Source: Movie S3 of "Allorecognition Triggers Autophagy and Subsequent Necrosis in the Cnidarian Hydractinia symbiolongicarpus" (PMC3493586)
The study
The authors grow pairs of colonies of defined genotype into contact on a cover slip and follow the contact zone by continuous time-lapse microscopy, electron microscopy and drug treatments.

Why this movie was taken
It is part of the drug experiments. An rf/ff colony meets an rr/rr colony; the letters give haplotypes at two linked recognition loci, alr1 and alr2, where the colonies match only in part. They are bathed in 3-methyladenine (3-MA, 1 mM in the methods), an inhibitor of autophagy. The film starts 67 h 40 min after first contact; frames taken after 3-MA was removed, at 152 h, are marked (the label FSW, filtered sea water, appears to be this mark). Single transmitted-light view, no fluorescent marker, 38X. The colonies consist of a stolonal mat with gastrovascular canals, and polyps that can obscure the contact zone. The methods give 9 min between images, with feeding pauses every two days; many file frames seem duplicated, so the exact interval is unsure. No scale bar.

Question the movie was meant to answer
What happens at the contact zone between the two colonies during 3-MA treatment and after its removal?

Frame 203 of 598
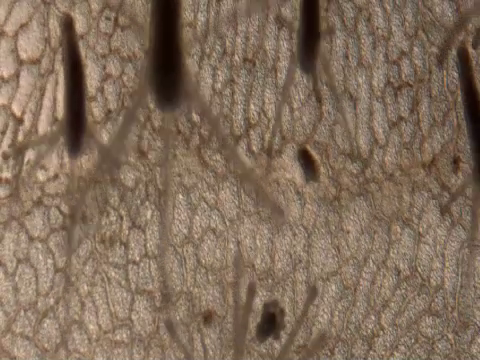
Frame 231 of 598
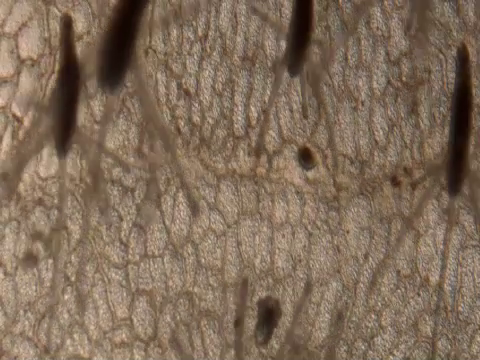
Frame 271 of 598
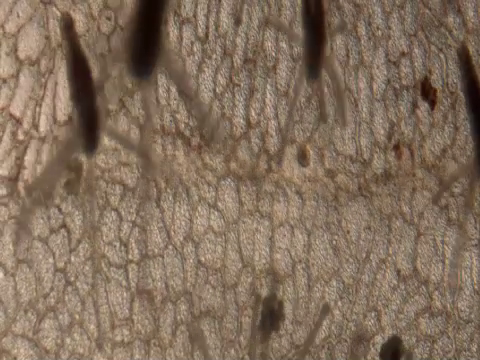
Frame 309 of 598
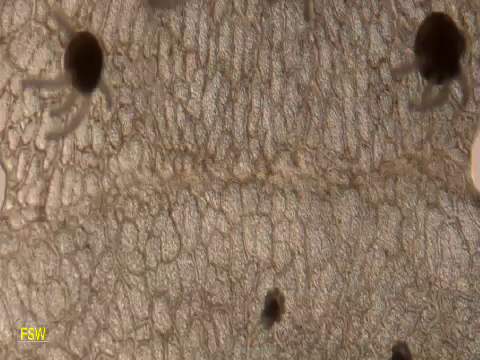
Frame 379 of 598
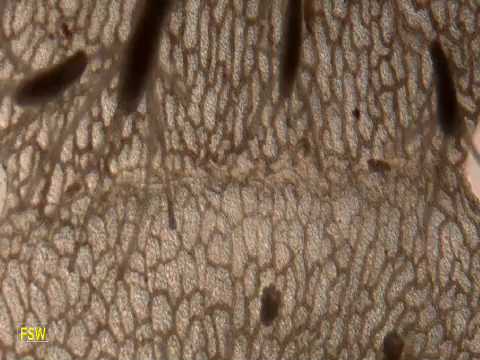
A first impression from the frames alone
Canals are lost from the contact zone before the drug is removed. Seen: while 3-MA is still present, the brownish irregular strip becomes a pale, grainy band with few obvious canals, edged fairly sharply on the lower colony's side (231 onward). No cleft or bright line forms. Inference: separation may have two stages. Canal closure or rerouting could proceed despite 3-MA, and only the later sharp ectodermal border or chitin step would need autophagy or another PI3-kinase process. Incomplete inhibition or slow breakdown would look the same.

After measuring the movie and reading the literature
Faint seam predates the claimed late canal loss
In one film of two partly matched hydroid colonies kept in an autophagy inhibitor, the seam between them is already faint when filming begins; its left part slowly becomes paler, but there is no net loss of the dark lines crossing the seam in the period before the drug is removed.

When two partly matched Hydractinia colonies meet they fuse, share gut canals, and normally separate about two days later. In Movie S3 one such pair is held in 3-MA to 152 h. The first reader proposed that canals are lost from the contact strip at frames 203-308, before the drug is removed.

The tests that would establish this biologically cannot be run: there is no dye, no autophagy marker, no matched pair in 3-MA and no second 3-MA film. The tests that could be run went mostly against it. Counting dark transverse lines on four rows of the strip gives 65 detections before and 65 after. With a free-path cut, the strip is already below both flanks in 17 of 18 segment-windows at the start. The middle does not change, and the right falls together with its flanks. The left does fall, but most of that drop is near frame 127, and a step at 203 is not significant once serial correlation is allowed for (p=0.14).

Some results favour the reader. The left third becomes lighter and yellower from about frames 183-211. Lines in the strip keep their positions less often than in flanks over the later interval (43 of 65 against 37 of 41), so rerouting without net loss is possible, as is unstable detection of faint lines. A line-based profile looked sharper late in two of three segments, but was drawn on late frames. The reader is also right that no bright line appears under the drug; it rises from about frame 340.

My own first reading also had to be narrowed. An all-orientation cut finds the seam poor in only 8 of 15 segment-windows, all of the left but none of the middle. The transverse cut is also just as low after separation (21 of 21), so it cannot tell fused from separated tissue. 'Faint seam' is safe; 'canals absent' is not.

In untreated S1 the zone is below both flanks in 1 of 6 segment-windows before separation and 6 of 8 later, with exceptions both ways. It hints at a difference under 3-MA, in one film each and with different contact geometry.

The paper reports continued fusion in 3-MA and shows no figure of it; the seam is not described. The nearest opened parallel elsewhere is Didemnum fusion and retreat, without canals or drug. Verdict: a pale, faint seam and no cleft are seen; net canal loss in this window is not; two stages remain untested and unlikely on this evidence.

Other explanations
1. Slow partial separation because 3-MA acts incompletely (about 20%). For: left paling and line turnover. Against: no bright line until about frame 340; the paper reports 5 of 5 treated pairs still fused at 96 h. No autophagy marker under the drug.
2. Imaging only: contrast, focus or canal thinning (about 15%). For: right flanks fall with the strip; upper-flank canal signal rises up to about twofold after washout. Against: left paling is local.
3. Two stages, canal closure independent of the drug-sensitive step (about 10%). For: faint seam without a cleft for about 84 h in this one pair; turnover could be rerouting. Against: no net line loss in the window; paper's order is ectodermal separation between parallel canals, stalling where canals had run across; 3-MA is not specific. The needed tests (dye across the seam, matched pair in 3-MA, autophagy marker, film from contact) cannot be run here.

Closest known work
PMC3493586 (source, opened) is nearest: same film, same fusion in 3-MA and separation after removal; it does not mention a faint or pale seam under the drug. PMC6004106 (opened, passages): allogeneic Didemnum colonies fuse, zooids retreat, translucent zooid-poor zones form and split, isogeneic pairs do not retreat, and the authors liken it to Hydractinia transitory fusion; it differs in having no connecting vessels and no drug. PMC3276163 (opened, passages): transitory fusion chronology depends on the shared locus; nothing on canals or drugs in the passages read. PMC7098123 (opened, no match). Left as new: only a description of a faint, partly paling seam in one 3-MA pair.

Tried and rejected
Ridge density: no step at 203. Least-cost crossing: failed its positive control, the real separation. Fixed-line profile: positive in left and mid but biased to late frames. S2 cut count: confounded by empty areas and by margin lines after separation. Isotropic cut: did not support a canal-poor seam in the mid segment. A step at 203 on the left: nominal p=0.007 did not survive circular shift, p=0.14. My first wording, 'canal-poor seam', is narrowed to a faint seam.

